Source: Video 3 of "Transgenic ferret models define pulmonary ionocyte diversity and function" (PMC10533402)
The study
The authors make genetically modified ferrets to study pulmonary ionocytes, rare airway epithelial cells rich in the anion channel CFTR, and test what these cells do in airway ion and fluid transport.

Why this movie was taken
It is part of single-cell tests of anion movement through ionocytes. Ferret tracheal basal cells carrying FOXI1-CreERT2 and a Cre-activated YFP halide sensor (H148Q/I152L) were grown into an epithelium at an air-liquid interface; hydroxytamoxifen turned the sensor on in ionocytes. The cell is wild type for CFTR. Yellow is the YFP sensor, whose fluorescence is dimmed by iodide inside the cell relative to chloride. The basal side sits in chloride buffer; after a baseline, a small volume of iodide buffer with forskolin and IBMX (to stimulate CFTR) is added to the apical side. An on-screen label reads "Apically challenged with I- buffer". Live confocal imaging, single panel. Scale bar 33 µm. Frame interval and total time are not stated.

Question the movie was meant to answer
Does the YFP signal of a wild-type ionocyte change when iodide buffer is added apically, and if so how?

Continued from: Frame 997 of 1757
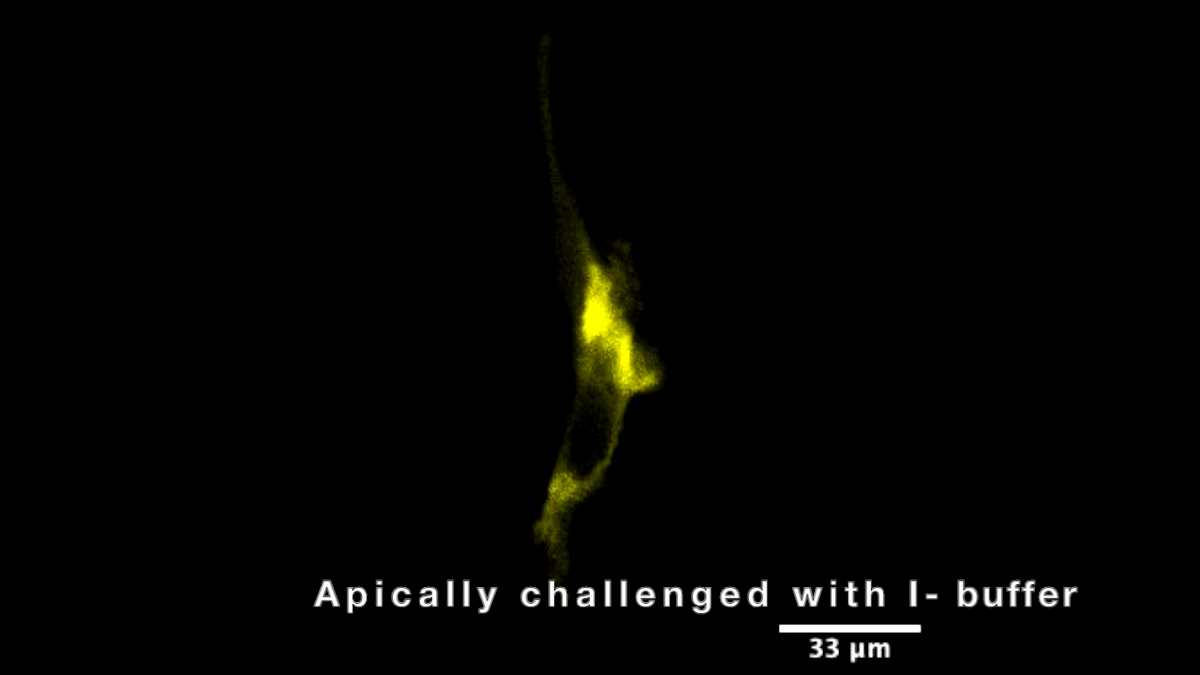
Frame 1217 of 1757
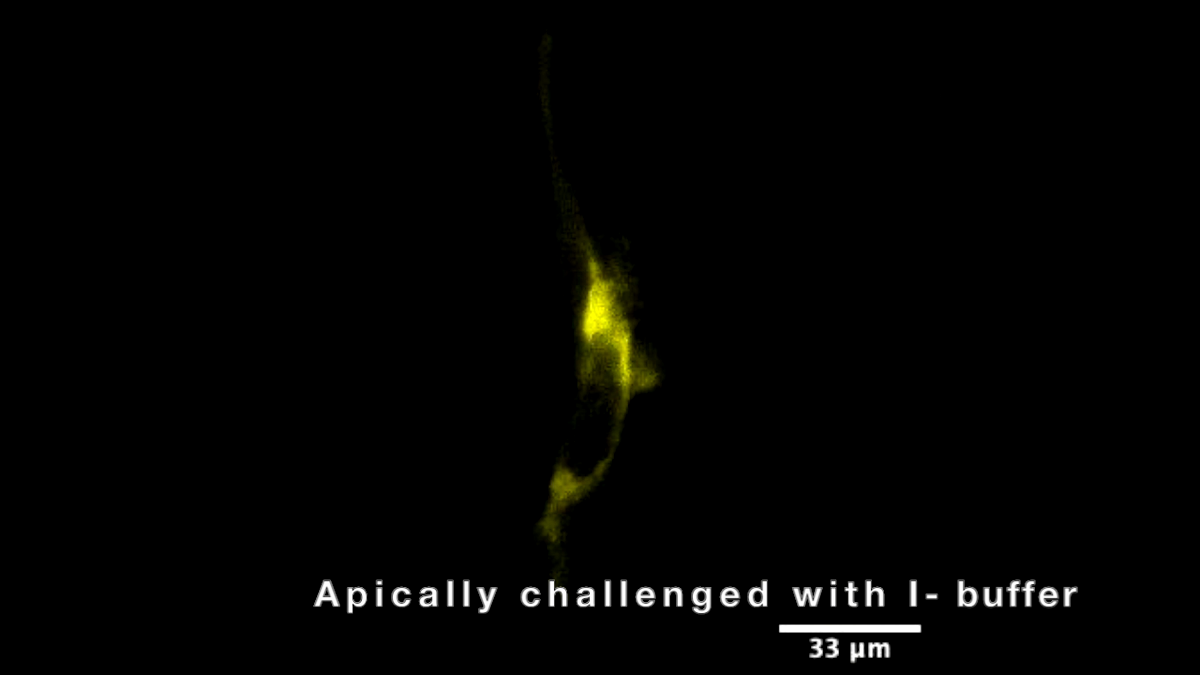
The ionocyte keeps quenching its sensor, but more slowly than before, as expected if its cytoplasm is nearing a new balance between iodide entering apically and halide leaving. Over these 220 frames the YFP declines gradually in the body, the side lobe, the slender process and the lower end. The thin rim on one side of the oval almost fades from view, and the body's brightest patches lose most of their saturation, so the body now reports the loss too.

The slowing may reflect a shrinking iodide gradient, the sensor's saturable binding of iodide, or basal chloride continuing to replenish the cell; the movie cannot separate these. The flat baseline argues against bleaching as the main cause, but a slow decline leaves more room for it. Slight changes in the fine outline late in the interval fit a small focus shift or faint edges dropping below detection, with no clear shrinkage. The remaining YFP signal shows that quenching is incomplete.

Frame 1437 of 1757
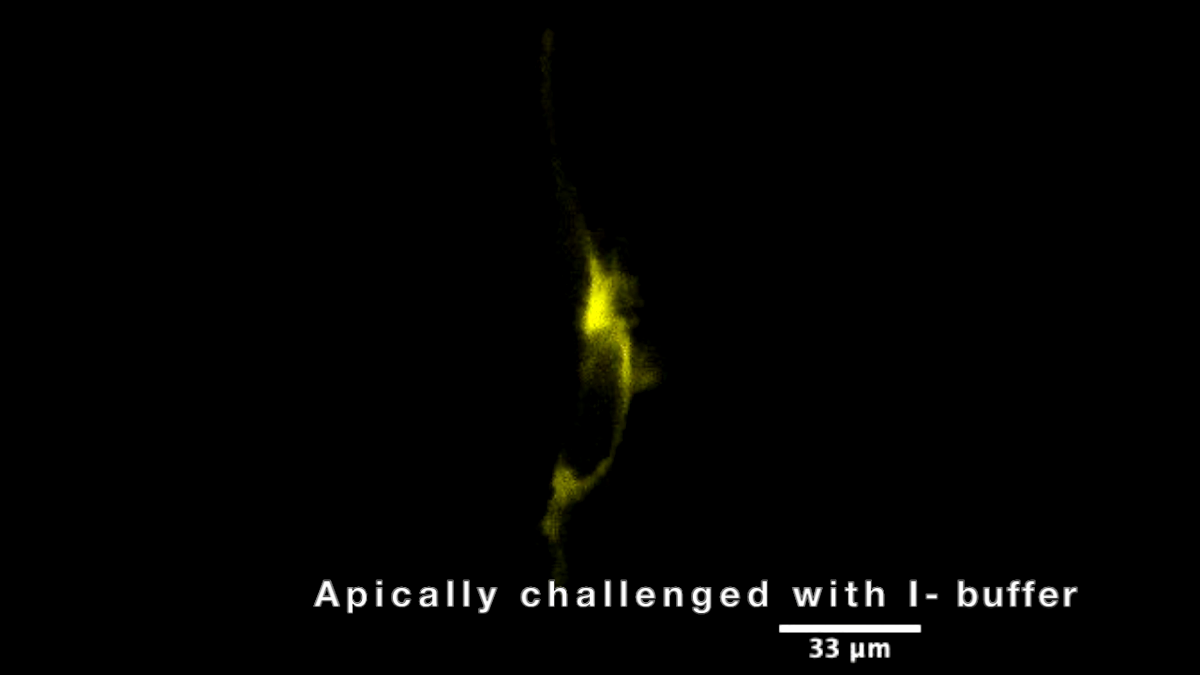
The ionocyte has reached a nearly steady halide balance: iodide entering apically is probably now matched by halide leaving, so its sensor loses little more signal overall. Over these 220 frames the YFP stays about level in the brightest part of the body and the spot below the dim oval, while the rounded bulge on the body's flank and the base of the slender process fade. The remaining signal shows that the cell settles into strong but partial quenching, as expected if basal chloride keeps replacing some of the iodide or the cytoplasmic iodide is too low to quench the sensor fully. CFTR may still be open, since a steady signal can hide continuing flux.

The ragged lobe beside the upper body brightens by about a quarter as the nearby bulge loses about 40% of its signal. Halide spreading through one cytoplasm should not brighten one part while dimming another, so slow movement of the epithelium or focus is the likelier cause, as in the baseline when the same lobe also brightened; a change in the cell's shape is possible. This also makes fading of faint edges alone a poorer explanation for the outline changes noted earlier.

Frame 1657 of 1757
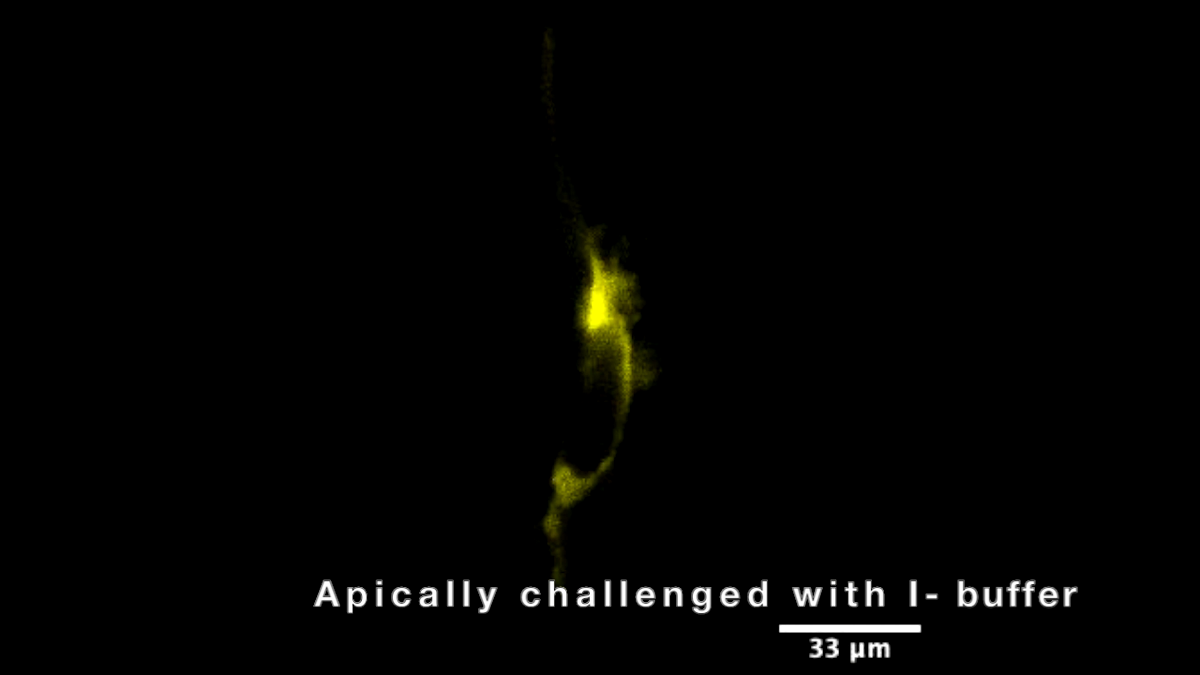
The ionocyte now holds a nearly steady halide balance, with its sensor strongly but not completely quenched. Over these 220 frames the YFP stays about level in the lower end and the brightest part of the body. The bulge on the body's flank and the base of the slender process fade a little more, while the ragged lobe beside the upper body goes on brightening, by about a tenth. These opposite local changes again fit a slow shift of focus or tissue, or a change in cell shape, better than a further change in cytoplasmic iodide.

The lack of any general recovery argues against a passing disturbance and suggests that iodide remains in the cell, with entry roughly matched by exit. For this wild-type ionocyte, the answer so far is a sustained but incomplete loss of YFP signal, mostly during the first few hundred frames after the abrupt drop. Attributing that entry to CFTR would need a CFTR-deficient ionocyte or an inhibitor for comparison.

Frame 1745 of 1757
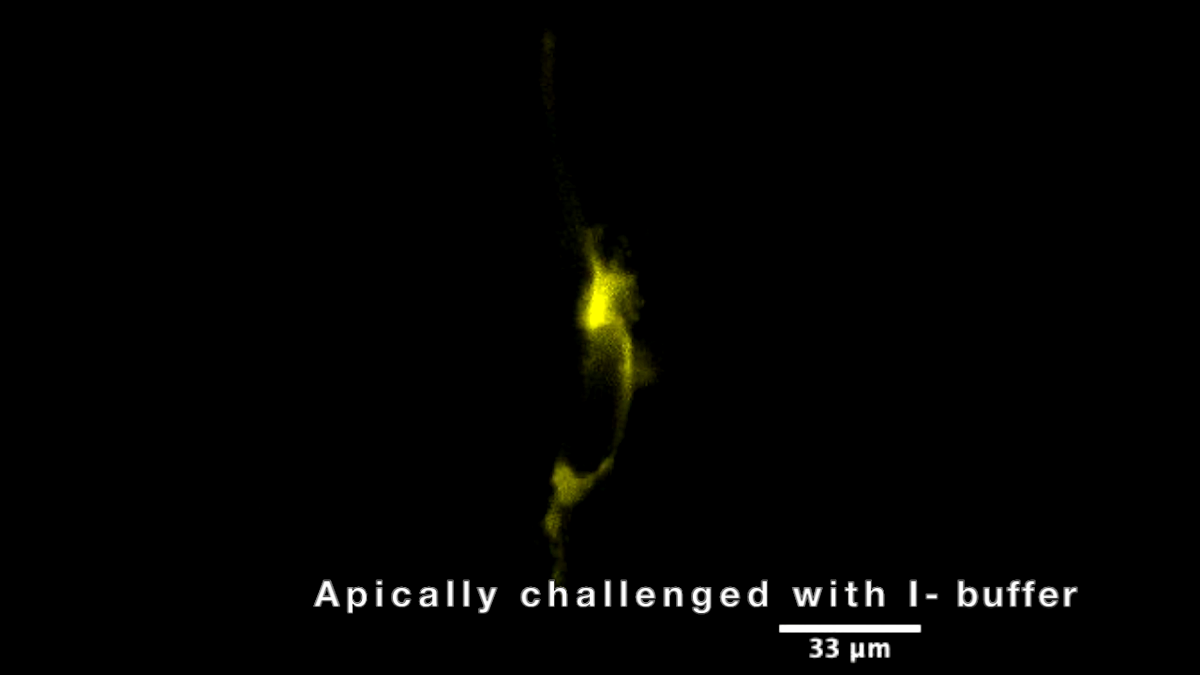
The ionocyte ends the movie at its new halide balance, with the YFP sensor still strongly but not completely quenched. Over these 88 frames the signal in the lower end and the slender process stays level within the flicker. The ragged lobe beside the upper body continues its slow brightening, by about a tenth, the thin strand leading to the lower end looks slightly fainter, and the edge of the brightest patch shifts a little. Such opposite local differences fit slow movement of focus or tissue, or of the lobe itself, better than a new phase of iodide entry.

A plateau does not mean that transport has stopped: iodide may still enter apically while iodide and chloride leave, and partial saturation of the sensor could hide a small further rise. Without a return to chloride buffer, the movie cannot show whether the quenching is reversible, which would help separate iodide from bleaching. It therefore supports iodide uptake by this wild-type ionocyte under cAMP stimulation, but leaves CFTR's share and any pH effect unresolved.

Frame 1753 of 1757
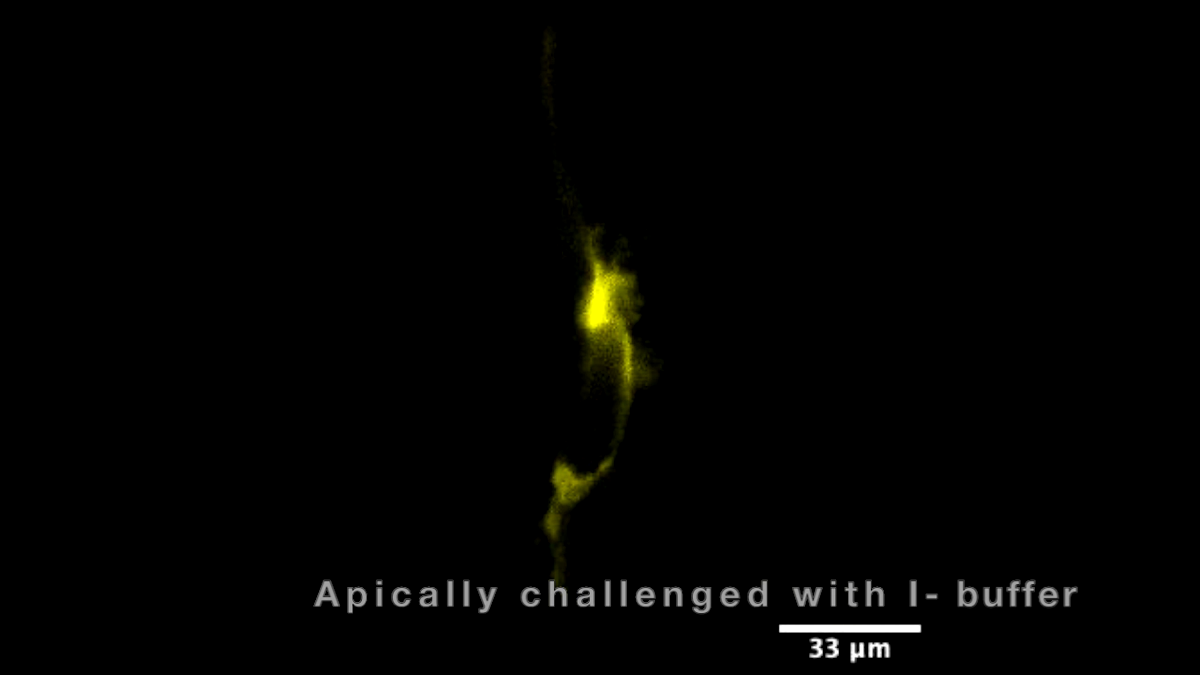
The ionocyte's halide balance shows no visible change over these last eight frames. The YFP sensor stays strongly but not completely quenched, and its small differences in the thin strand, the ragged lobe and the lower end come and go within the flicker, so nothing here points to further iodide entry. The cell also keeps its outline, so there is no late swelling or shrinkage.

The challenge label is fading while the sensor signal holds, which looks like an editing transition and gives no evidence that the iodide was washed out. That again makes label timing a loose guide to when iodide first reached the cell. The ionocyte therefore finishes without recovery, probably with iodide still in its cytoplasm and entry nearly matched by exit, although so short an interval could not reveal a slow drift.

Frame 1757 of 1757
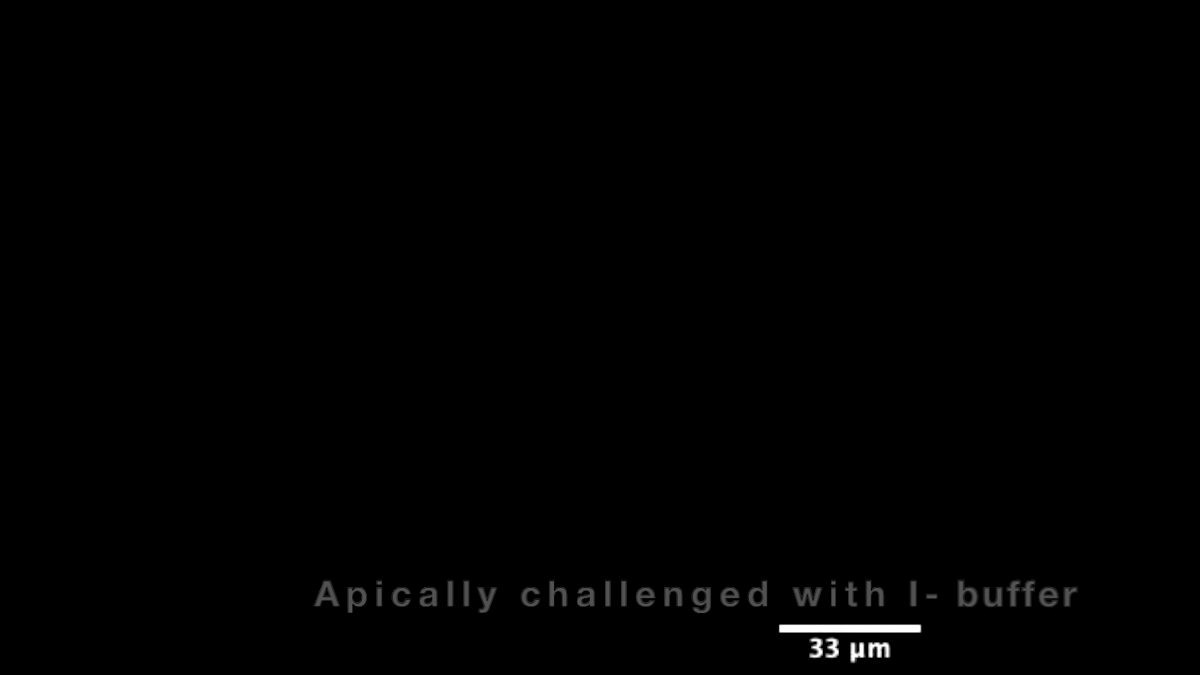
The ionocyte gives no readable signal at the end, and its last interpretable state is the quenched plateau. The YFP disappears everywhere within three frames, even from the brightest part of the body, and brightening recovers no trace, while the scale bar stays bright and the label is still fading. Iodide quenching took hundreds of frames and had levelled off, so a sudden complete quench is implausible; lysis would be unlikely to clear every part of the cell so evenly. The image clip has almost certainly ended before its overlays.

Because the images and labels were evidently edited separately, a join between clips, like a disturbance from adding fluid, remains a good explanation for the abrupt drop and small jump in position before the challenge label. The gradual loss that followed is the better evidence: this wild-type ionocyte's sensor dims in a sustained but incomplete way, consistent with iodide entry. The companion recordings, of a wild-type ionocyte given chloride and a CFTR-deficient one given iodide, show no comparable decline after their own steps, which points to iodide and CFTR, though each is a single cell. Any pH effect and reversibility remain untested here.

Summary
This wild-type ferret ionocyte expresses a YFP sensor that iodide dims more than chloride does. Apical iodide can enter through anion channels such as CFTR, which forskolin and IBMX should open by raising cAMP. Basal chloride can keep replenishing the cell. Only frame numbers are known, so true rates are not.

In chloride buffer the ionocyte held its signal and shape to about frame 809, apart from a slow drift that moved it by about 1 µm and brightened one faint lobe. The signal then fell by a little under a quarter in one step by frame 813, with a jump of about 0.6 µm, before the challenge label appeared at about 862. Fluid addition, a focus shift or a join between clips probably explains that step, because controls show similar ones. The sensor then dimmed without pause: the moderately bright, unsaturated parts fell from about 78% of baseline just after the step to 54% as the label came up, 18% by frame 997 and 9% by 1217, then stayed near 10–13%. That course probably reflects iodide accumulating until entry roughly matched exit. There was no general recovery and no clear gross swelling or shrinkage. The blank frame 1757 is almost certainly the end of the image clip.

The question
Yes: the wild-type ionocyte's YFP signal falls strongly, progressively and lastingly around the apical iodide challenge, as expected if iodide enters. Frames 1–809 are the baseline, 813–1217 the loss and 1217–1753 the plateau. The decline starts before the label and does not change pace when it appears, so the label lags and the step at 813 probably marks the addition. The study's companion videos sharpen the cause. A wild-type ionocyte given apical chloride, and a CFTR-deficient ionocyte given apical iodide, also step down by about 14% and 19%, but their moderately bright parts then recover to roughly 85–110% of baseline. Bleaching or fluid addition alone is therefore unlikely, and CFTR is probably needed for the large loss. These are single cells, saturation hides changes in their bodies, and focus drift dims some thin parts of the CFTR-deficient cell and brightens others. The movie cannot exclude a pH contribution or show reversibility.

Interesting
1. The ionocyte's parts change in opposite directions after quenching: from frame 1217 to the end the ragged lobe beside the upper body brightens by about half, while the bulge on the body's flank loses about half its signal. The same lobe brightened by about a third during the chloride baseline. Slow movement through the optical section is likeliest (moderate confidence), though the lobe may itself be moving; the study's time-lapse of ionocytes describes highly dynamic appendages. Regional differences in iodide flux are less likely. Unsaturated z-stacks with a halide-insensitive reference dye would test this.

2. The dim oval stays darker than its rims throughout, about half as bright at baseline and almost empty at the plateau. Because untargeted YFP usually enters nuclei, the oval may be a vacuole or a neighbour the ionocyte wraps around, rather than a nucleus (moderate confidence against a nucleus if the sensor is untargeted). Nuclear and membrane stains with three-dimensional reconstruction would settle it.

3. The ionocyte plateaus with some signal remaining, about a tenth of baseline in its moderately bright parts, although the display cuts off faint signal and so may exaggerate the loss. Basal chloride may limit iodide accumulation, since human ionocytes carry basolateral barttin/chloride channels [PMC10575720], but incomplete sensor quenching or limited apical iodide could do the same (low confidence). Replacing basal chloride with iodide, blocking basolateral transport, calibrating the sensor and washing iodide out would separate these.

